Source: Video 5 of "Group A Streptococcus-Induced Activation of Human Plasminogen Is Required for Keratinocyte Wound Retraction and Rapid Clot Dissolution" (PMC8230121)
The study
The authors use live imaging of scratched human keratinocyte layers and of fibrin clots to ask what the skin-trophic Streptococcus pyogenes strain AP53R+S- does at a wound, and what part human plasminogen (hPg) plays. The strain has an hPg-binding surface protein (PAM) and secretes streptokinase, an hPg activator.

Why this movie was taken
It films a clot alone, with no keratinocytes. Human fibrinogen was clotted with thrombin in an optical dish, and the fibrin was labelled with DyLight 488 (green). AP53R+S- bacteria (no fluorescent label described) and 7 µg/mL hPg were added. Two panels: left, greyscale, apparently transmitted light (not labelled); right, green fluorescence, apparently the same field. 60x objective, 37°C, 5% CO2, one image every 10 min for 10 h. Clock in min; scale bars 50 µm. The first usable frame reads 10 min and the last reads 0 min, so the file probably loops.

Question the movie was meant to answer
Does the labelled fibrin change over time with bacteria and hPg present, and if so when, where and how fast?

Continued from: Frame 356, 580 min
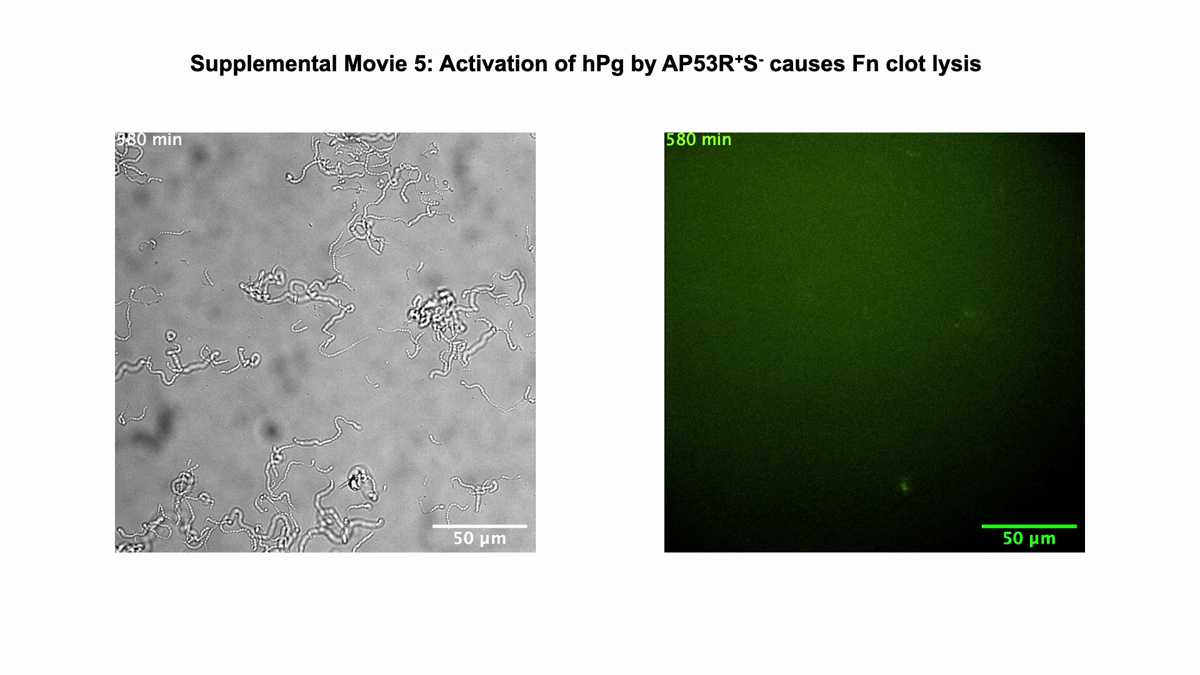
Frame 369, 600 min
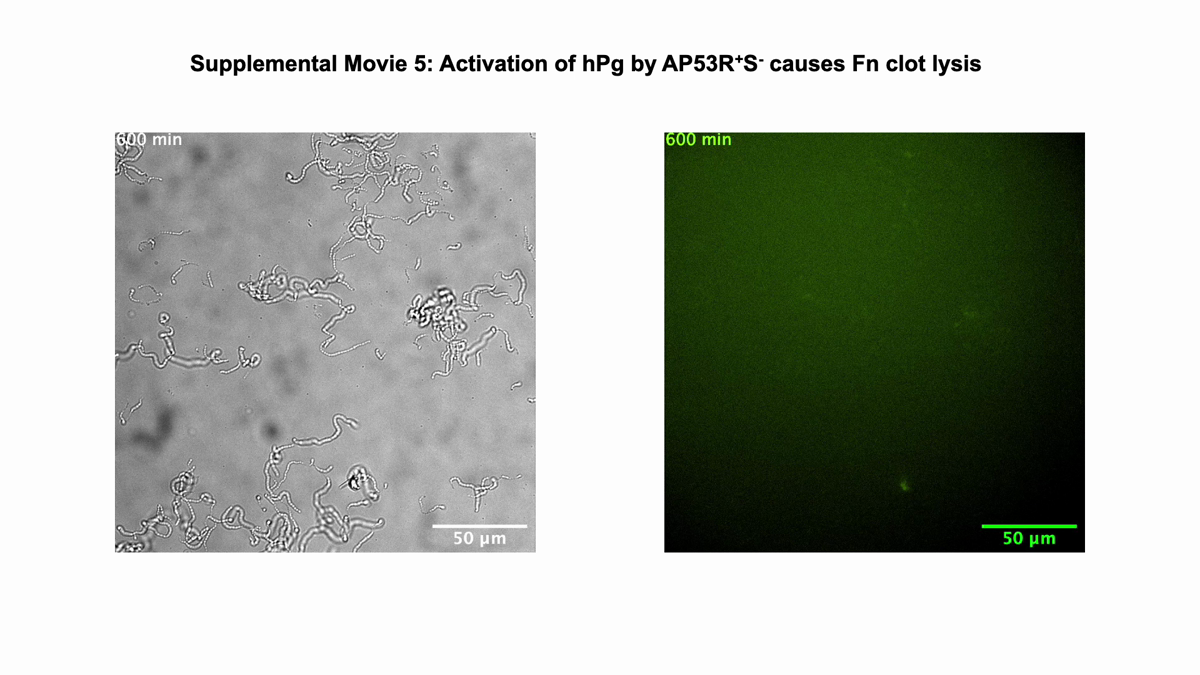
The streptococci end the recording as a surface-held population: aggregate bases and thick ropes keep their shape from 580 to 600 min, while loose chains still turn over. A long chain below the anchored core leaves by 590 min, and one just above the core appears at 590 min and is gone at 600 min, so capture remains brief for many chains. The branched chain near the lower edge keeps its outer arms unchanged while the loops over its branch point shift, and the total area of bacteria stays level; 20 min is too short to tell whether growth has slowed.

No fibrin network reforms, and the haze is steady. The compact body keeps its spot, and very faint patches lie over the core, second clump and upper-edge group, still either retained fibrin or autofluorescence.

Over 10 h, then, the clot's architecture held for about 100 min, dissolved across the field within roughly 40 min, and never returned. Plasmin fits best. This movie alone cannot assign the cause, but in the study's companion movies a clot with the same bacteria and no hPg, and one with a streptokinase-deleted strain, both keep their fibres for 10 h.

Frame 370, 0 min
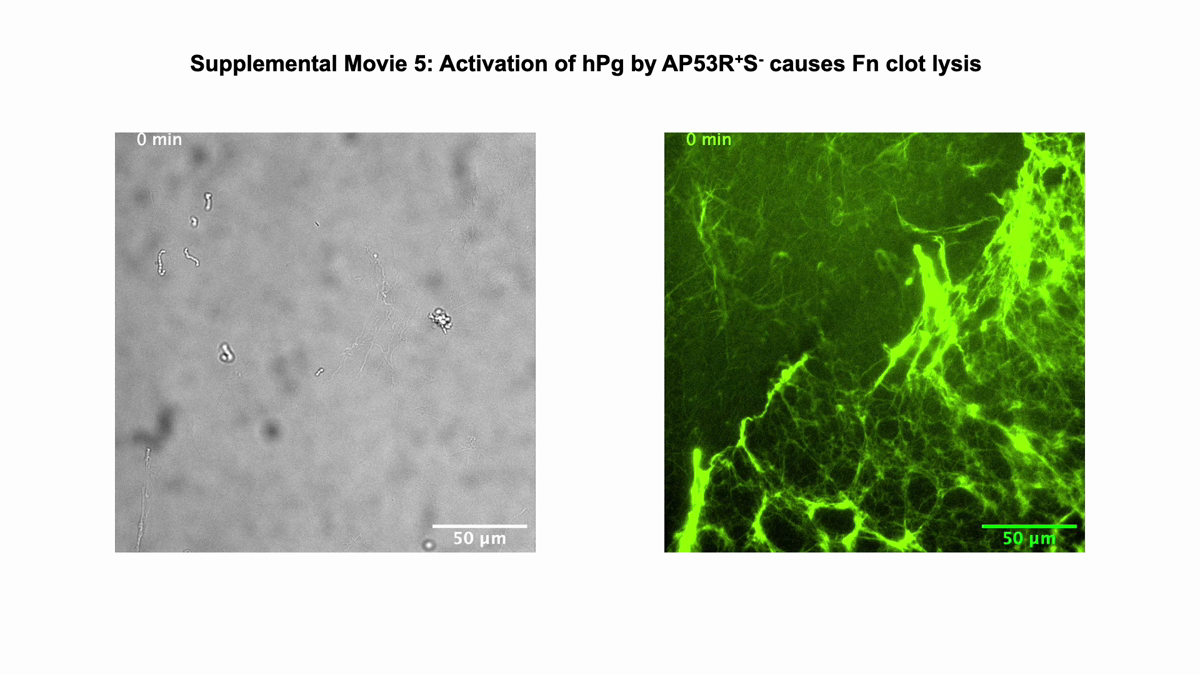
The fibrin has not re-formed: the clock has returned to 0 min, so this is the intact clot at the start, before any visible lysis. The border and its fibrin-poor side are already present, so streptococci did not carve them during the recording. Only a few short chains are in view, and the anchored clump is already in place, so it did not assemble from chains captured later.

The start also strengthens the case for lysis. The thickest fibrin bundles show faintly in transmitted light, without relying on the label, and those lines faded at 110-120 min with the labelled network and are absent at 600 min. Fibrin itself was therefore lost from this layer, which bleaching cannot explain.

A similar haze already covers the fibrin-poor region, so soluble fragments need not supply most of the later haze; unpolymerised protein or background may supply much of it.

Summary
Thrombin-made fibrin forms a branching scaffold, and plasmin can cut it. From other work, streptokinase activates hPg to plasmin; in strains of this class it does so efficiently only when PAM holds the hPg (PMC7948469), and fibrin also binds hPg. Here the bundles, pores and border held for about 100 min, with only slow dimming that bleaching could explain, while streptococcal chains became more numerous. At 110 min fine strands and bundles both began to thin, and by 120 min loss was clear in both. At 130 min the main supports were thin, beaded remnants, by 140 min only traces were left, and most of these had faded by 150 min. No network re-formed through 600 min. The lag probably reflects accumulating bacteria, streptokinase and plasmin, with lysines exposed on cut fibrin speeding the final collapse.

The streptococci crowded the field by 290-330 min, were then cleared from one side first and thinned sharply by 350 min, and partly returned by 450-460 min. Growth probably contributed, but drift and settling make counts unreliable. A small clump, present from 0 min, persisted while loose chains joined and left it.

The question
The movie clearly answers whether, when, where and how fast the fibrin changes. The network is intact at 0-10 min, tentatively thinning at 110 min, visibly failing at 120 min, fragmented at 130 min and essentially gone by 140-150 min, so most loss took 20-40 min. It occurred across the whole field, with the fibrin-poor region somewhat ahead, without a moving front or gaps around chains. The thickest strands also disappeared in transmitted light at 110-120 min, so bleaching cannot explain the loss.

It answers the cause only with help. In the study's companion movies, a clot with the same bacteria but no hPg keeps its fibres for 10 h with only gradual dimming, and so does a clot with a streptokinase-deleted strain. Loss therefore seems to need both hPg and streptokinase, and plasmin fits best. Those clots differ in form from this one, and neither companion tests PAM's role on a clot or blocks plasmin directly.

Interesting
1. Lysis came late and field-wide rather than around individual chains. Plasmin released from PAM-bearing cells, or streptokinase acting on fibrin-bound hPg, could cross a threshold throughout the mesh (moderately confident that something diffusible acts, unsure which). The companion clot filling a keratinocyte wound also stayed bright to about 80-90 min and was almost gone by 110-120 min, so the lag is not peculiar to this dish. Cell-free supernatant plus hPg, a PAM mutant on clots, and a fluorogenic plasmin substrate could separate the routes.

2. At 130 min the massive central bundles were beaded while a slimmer border strand stayed nearly continuous. Fibre packing, tension or plasmin access may therefore matter besides thickness (confident of the pattern here, unsure of its cause). In other work on single fibres, thin ones were readily cut while thicker ones tended to lengthen as they lost tension (PMC4340865). Labelled hPg, imaged in 3D at shorter intervals on clots of controlled fibre density, could separate these.

3. The anchored clump outlasted the visible network and repeatedly caught and released chains, sometimes with faint signal over it, and two later holding sites carried faint signal too. Residual fibrin might help hold them, but glass adhesion and autofluorescence remain possible (low confidence): in the companion clot with streptokinase-deleted bacteria, cells show in relief in the fluorescence panel, so faint signal over aggregates need not be fibrin. Unlabelled fibrin, adhesin mutants, gentle flow and a different fibrin dye could distinguish them. Firm holding sites that shed chains might let bacteria both persist and spread in a wound.

